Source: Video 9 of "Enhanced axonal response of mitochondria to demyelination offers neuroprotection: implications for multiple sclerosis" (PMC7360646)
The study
The authors ask how neuronal mitochondria behave when axons lose myelin, using mouse cerebellar slices, cultured dorsal root ganglion neurons, mice and human multiple sclerosis tissue.

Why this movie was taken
It belongs to a set of live recordings of Purkinje cell axons in cerebellar slices from C57BL/6 mouse pups, comparing myelinated axons (Videos 1-5) with axons demyelinated by lysolecithin (Videos 6-10). By file number this is a demyelinated axon, but no label in the frames confirms it. Mitochondria carry the lentiviral photoconvertible protein mito-mEOS2. Those in the proximal 50 µm of the axon were converted from green to red with a 405 nm laser just before filming, so red marks mitochondria already there and green marks unconverted ones. Single panel, confocal stack projection, one frame per minute for 20 min, about 85 µm of proximal axon. In the paper's figure the cell body lies to the left; presumably the same here. No clock or scale bar.

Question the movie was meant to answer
Do mitochondria enter or move along this axon segment during filming, and if so in which direction and how fast?

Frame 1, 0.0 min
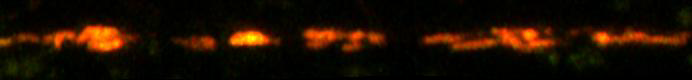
The Purkinje cell's proximal axon carries its output away from the cell body and depends on mitochondria for the ATP that ion pumps use to restore gradients after firing. In neurons generally, kinesin-1, coupled through Miro and TRAK adaptors, carries mitochondria outward along microtubules, dynein returns them, and many stay docked. Losing myelin exposes more membrane to ion leak and redistributes channels, which probably raises energy demand; the experiment asks whether the neuron answers by sending more mitochondria into the axon. Converted mito-mEOS2 marks the residents, so an unconverted mitochondrion appearing among them would be a candidate newcomer, and its path would give direction and speed.

At the start, the axon holds its residents in elongated clusters a few micrometres or more long, separated by nearly empty stretches where a traveller should be easy to spot. Some clusters look like several mitochondria lying side by side, though the projection cannot separate touching organelles from one long one. Converted signal spans essentially the whole segment, further than the stated 50 µm. The brightest compact cluster looks mixed, largely because its converted signal is saturated; around its rim the unconverted share is only slightly above that of other residents, so mixed signal alone does not identify an arrival. Faint unconverted patches beside the axon probably belong to neighbouring processes. No distinct unconverted mitochondrion stands out within it. Myelin is unlabelled, and one frame cannot show movement.

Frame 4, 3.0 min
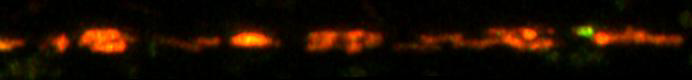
An unconverted mitochondrion has entered the axon from its distal end and is travelling inward, toward the cell body if that lies on the presumed side. Absent at 1 min, it overlaps the distal resident cluster at 2 min and sits just past that cluster's proximal end at 3 min. If this is one organelle, it covered about 8-9 µm in that minute, averaging roughly 0.14 µm/s, within the usual range for motor-driven mitochondrial transport. Retrograde runs generally use dynein, so dynein is the probable motor here. Its strong unconverted signal points to an origin beyond the photoconverted zone, so this is not delivery from the cell body.

The residents mostly hold position, as docked mitochondria would, but some change shape. One thin strand midway along the segment extends inward by about 3 µm over the three minutes, and the strand beside the large proximal cluster draws into a compact body, widening the gap. Slow sliding or stretching along microtubules could explain both; fission or fusion cannot be resolved.

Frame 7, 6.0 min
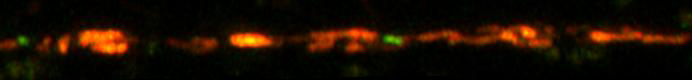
The inbound mitochondrion moves in bursts, and a second unconverted one appears at the opposite end of the axon. The first covers about 5-6 µm toward the presumed cell body by 4 min, overlapping a resident cluster, then about 18 µm in the next minute (roughly 0.3 µm/s). By 6 min it has stalled beside the distal end of the next cluster. This assumes one organelle throughout, and one frame per minute hides brief pauses. The average speed of moving mitochondria in resting mouse saphenous nerve axons is similar, about 0.3 µm/s [PMC3876979]. Active dynein followed by motor disengagement, docking or crowding could explain the run and stop; its arrest next to residents does not show fusion.

The second mitochondrion appears at the proximal edge at 4 min and advances outward only about 2-3 µm by 6 min (near 0.02 µm/s), passing the end of a resident strand. If the cell body lies on that side, this is anterograde entry, probably kinesin-driven with pauses.

Most large resident clusters stay put while thin strands reshape. The strand that had been extending inward bridges the gap to the middle cluster at 4 min, then draws back by about 3-4 µm by 6 min; the inbound mitochondrion stops in this same gap, though nothing shows that the two are linked.

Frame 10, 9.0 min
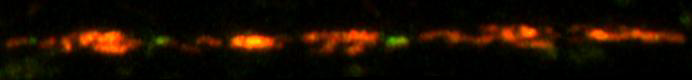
An unconverted mitochondrion now appears to run outward past the large proximal resident cluster. The slow entrant near the proximal edge looks stretched at 7 min; by 8 min, unconverted signal sits in two places, a small spot left behind and a thin piece about 2-3 µm ahead. At 9 min the spot remains, the leading piece is gone, and a compact unconverted mitochondrion lies in the gap beyond the cluster. If that is the leading piece, it covered about 13 µm in a minute (roughly 0.2 µm/s), fitting a kinesin-driven run if the cell body lies on the presumed side. Fission of the entrant could explain the pair, but so could two mitochondria that had overlapped. A faint patch was already beside this gap, but the new signal is brighter and in line with the axon.

The inbound mitochondrion stays parked, wobbling by about 1 µm, consistent with docking or a motor tug-of-war. Large residents hold position, while the proximal part of the middle cluster loosens into separate-looking strands, probably by sliding or reshaping.

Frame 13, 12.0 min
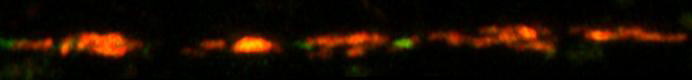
The outward-moving unconverted mitochondrion passes a second resident cluster, then slows. It leaves the gap by 10 min, when unconverted signal in the compact cluster rises by about a fifth and broadens toward its distal end while converted signal hardly changes; the rise has gone by 12 min, as expected if the mitochondrion passed over the cluster. At 11 min a small unconverted mitochondrion emerges on the distal side, about 16 µm from the 9 min position (averaging 0.13 µm/s if the same organelle). It then advances only 1-2 µm, reaching the middle cluster's proximal end. This strengthens the case for directed outward transport, probably by kinesin; its slowing could reflect opposing dynein, crowding or a docking attempt.

The spot left behind near the proximal edge advances about 3 µm by 10 min, then its identity is lost: a brief bright spot in the large proximal cluster at 11 min, or weak unconverted signal just short of that cluster at 12 min, could be it. New unconverted signal appears at the edge at 10 min, extends about 3 µm inside by 11 min and persists, suggesting another entry from the presumed cell-body side. The earlier inbound mitochondrion remains parked, and the large residents hold position, so transport continues past a mostly stationary population.

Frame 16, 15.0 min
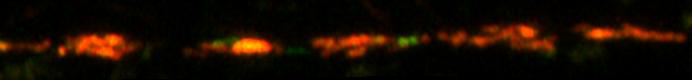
Outward transport resumes strongly: the unconverted mitochondrion that had slowed at the middle cluster apparently restarts and leaps past the parked inbound one. It is gone from that cluster's proximal end at 13 min, when unconverted signal appears over a small resident about 22 µm farther out; at 14 min that resident is again mainly converted and an unconverted spot sits another 11 µm on. If this is one organelle, it averaged roughly 0.36, then 0.19 µm/s, fitting kinesin-driven runs, and it passed the resident without visibly mixing label. By 15 min it is hidden among the distal residents or has left the segment.

More unconverted mitochondria follow. Two small pieces lie about 3 µm apart beyond the large proximal cluster at 13 min. At 14 min one piece lies along the strand on the compact cluster's proximal side, with more unconverted signal at that cluster's edge, and by 15 min unconverted signal flanks the cluster on both sides. Paired in order, the leader averaged about 0.13 µm/s over two minutes and the follower the same over one before slowing, so they probably travelled outward as a pair; overlap leaves this uncertain. Their source could be the proximal-edge signal, which fades by 14 min, or the spot lost earlier.

The parked mitochondrion and the large residents barely move, so its stall reflects local docking or motor state rather than a blocked axon.

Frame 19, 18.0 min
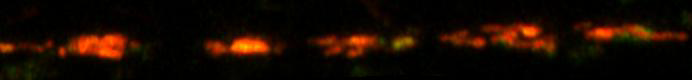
Unconverted mitochondria keep moving through the axon, and traffic now appears to run both ways. By 16 min unconverted signal has left the compact cluster's proximal side, while two pieces sit at and just inside the proximal end of the middle cluster. Either the follower has caught up, at about 0.18 µm/s, or one mitochondrion has stretched. Both are gone at 17 min, when unconverted signal lies about 20-22 µm farther out. If it is one of them, it averaged 0.33-0.37 µm/s, probably another kinesin-driven run; only faint signal remains nearby at 18 min. A weak unconverted spot about 4 µm inside the proximal edge at 16 min may be another entrant.

At the distal edge, an unconverted mitochondrion appears at 16 min, and similar signal sits about 5 µm inward at 17 min. That fits a second, probably dynein-driven entry (about 0.09 µm/s), although the edge signal could instead be the earlier outward traveller leaving. By 18 min the distal signal broadens along two sides of the resident strand, from slowing, stretching or overlap with the outward piece.

The parked mitochondrion holds position but gains mixed signal as a small converted neighbour disappears beside it, and a small unconverted spot appears on its proximal side at 18 min. Fusion would mix their matrix label, but overlap would look the same. Large residents remain in place, while the compact cluster's proximal strand draws in by about 2-3 µm.

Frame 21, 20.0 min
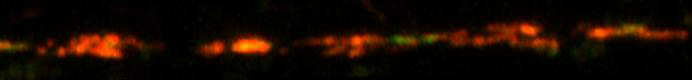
The parked mitochondrion's site becomes active at the end of the recording: by 20 min its compact, mixed signal has become a thin unconverted strand plus a second piece, reaching about 2-3 µm farther out to the next resident cluster. Stretching with fission, or a second mitochondrion emerging from overlap, could explain this. The converted and unconverted signals separate partly at 19 min and further at 20, though each piece still carries some of both, which weakens the earlier fusion idea and favours overlap.

At the distal end, the unconverted signal that arrived by 17 min stays among the residents through 20 min, so whatever carried it there has paused or docked. Unconverted signal returns at the proximal edge at 19 min and extends about 3 µm inside, probably another entry from the cell-body side, but it has not advanced further by 20 min. A small unconverted spot on the large proximal cluster at 19 min cannot be followed.

Large residents stay put, while thin strands beside them extend 2-3 µm. Over 20 minutes, apparent entries came from both ends, with more sustained outward runs; whether demyelination increases this traffic requires comparison with myelinated axons.

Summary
The proximal axon of this Purkinje cell, presumably demyelinated, held a mostly stationary mitochondrial population through which a few small mitochondria travelled. At 0 min, converted residents formed elongated clusters and no distinct unconverted mitochondrion lay among them. From 2 to 5 min, one unconverted mitochondrion ran inward from the distal end in bursts, probably by dynein. By 6 min it had stalled beside the middle cluster, where it stayed for most of the movie. Another entered at the opposite end, presumed nearest the cell body, at 4 min. It crept, then apparently ran outward in steps from 8 to 14 min, probably by kinesin, passing the residents and the parked mitochondrion. More unconverted signal appeared at that end at 10 and 19 min. Two small pieces moved outward from 13 to 16 min, probably as a pair, and a further outward run is likely at 16–17 min. Unconverted signal at the distal edge at 16 min was probably a second inward entry; from 17 min unconverted signal remained among the distal residents to the end. At 19–20 min the parked site stretched or separated into pieces. Large residents kept their places while thin strands slid, bridged gaps briefly or reshaped by a few micrometres.

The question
Partly answered. Unconverted mitochondria do enter and move, in both directions. The inward run is the clearest (2–6 min): about 0.1–0.3 µm/s between frames, then a stall. Proximal entry shows at 4–6 min and probably again at 10–12 and 19–20 min. Outward steps (8–17 min) span about 0.13–0.37 µm/s, with creeping or pauses between; moving mitochondria in resting mouse saphenous axons average about 0.3 µm/s [PMC3876979]. Apparent outward runs outnumber inward ones, but one-minute sampling and overlap with residents leave identities uncertain, so counts and speeds are estimates. "Outward" assumes the cell body lies at the presumed end. One axon cannot show whether demyelination raised this traffic. Five other movies of the set differ greatly, from heavy streaming of unconverted mitochondria (files 3 and 4) to little beyond the proximal end (file 8), and neither their treatment nor equal labelling can be confirmed from the frames.

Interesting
First, travellers repeatedly slowed or stopped at the ends of the middle cluster: outward ones near its proximal end (12 and 15–16 min), the inward one at its distal end (6 min onward), in a gap that a resident strand had just bridged. This could mark local docking, perhaps by syntaphilin or local calcium acting on Miro, or chance. Low to moderate confidence. Test with faster imaging, calcium imaging and syntaphilin knockdown.

Second, the parked mitochondrion lay within about a micrometre of residents for over ten minutes and overlapped converted signal strongly at 18 min, yet the two signals partly separated again at 19–20 min; an outward traveller also passed over a resident at 13 min and left it mainly converted. Contact may not readily lead to fusion here. Low to moderate confidence, since overlap in projection mimics contact. Test by converting single mitochondria and tracking matrix mixing, with and without mitofusin 2.

Third, travellers looked small and compact while large clusters stayed put. Size may limit transport, or small mitochondria may be shed from larger ones elsewhere. Against a size limit, enlarging axonal mitochondria by removing the fission factor MFF in cortical neurons did not change their trafficking [PMC6258764]; the clusters here may instead be groups of docked mitochondria. Moderate confidence in the pattern, low in the cause. Test by measuring length against motility at super-resolution while altering Drp1 activity.

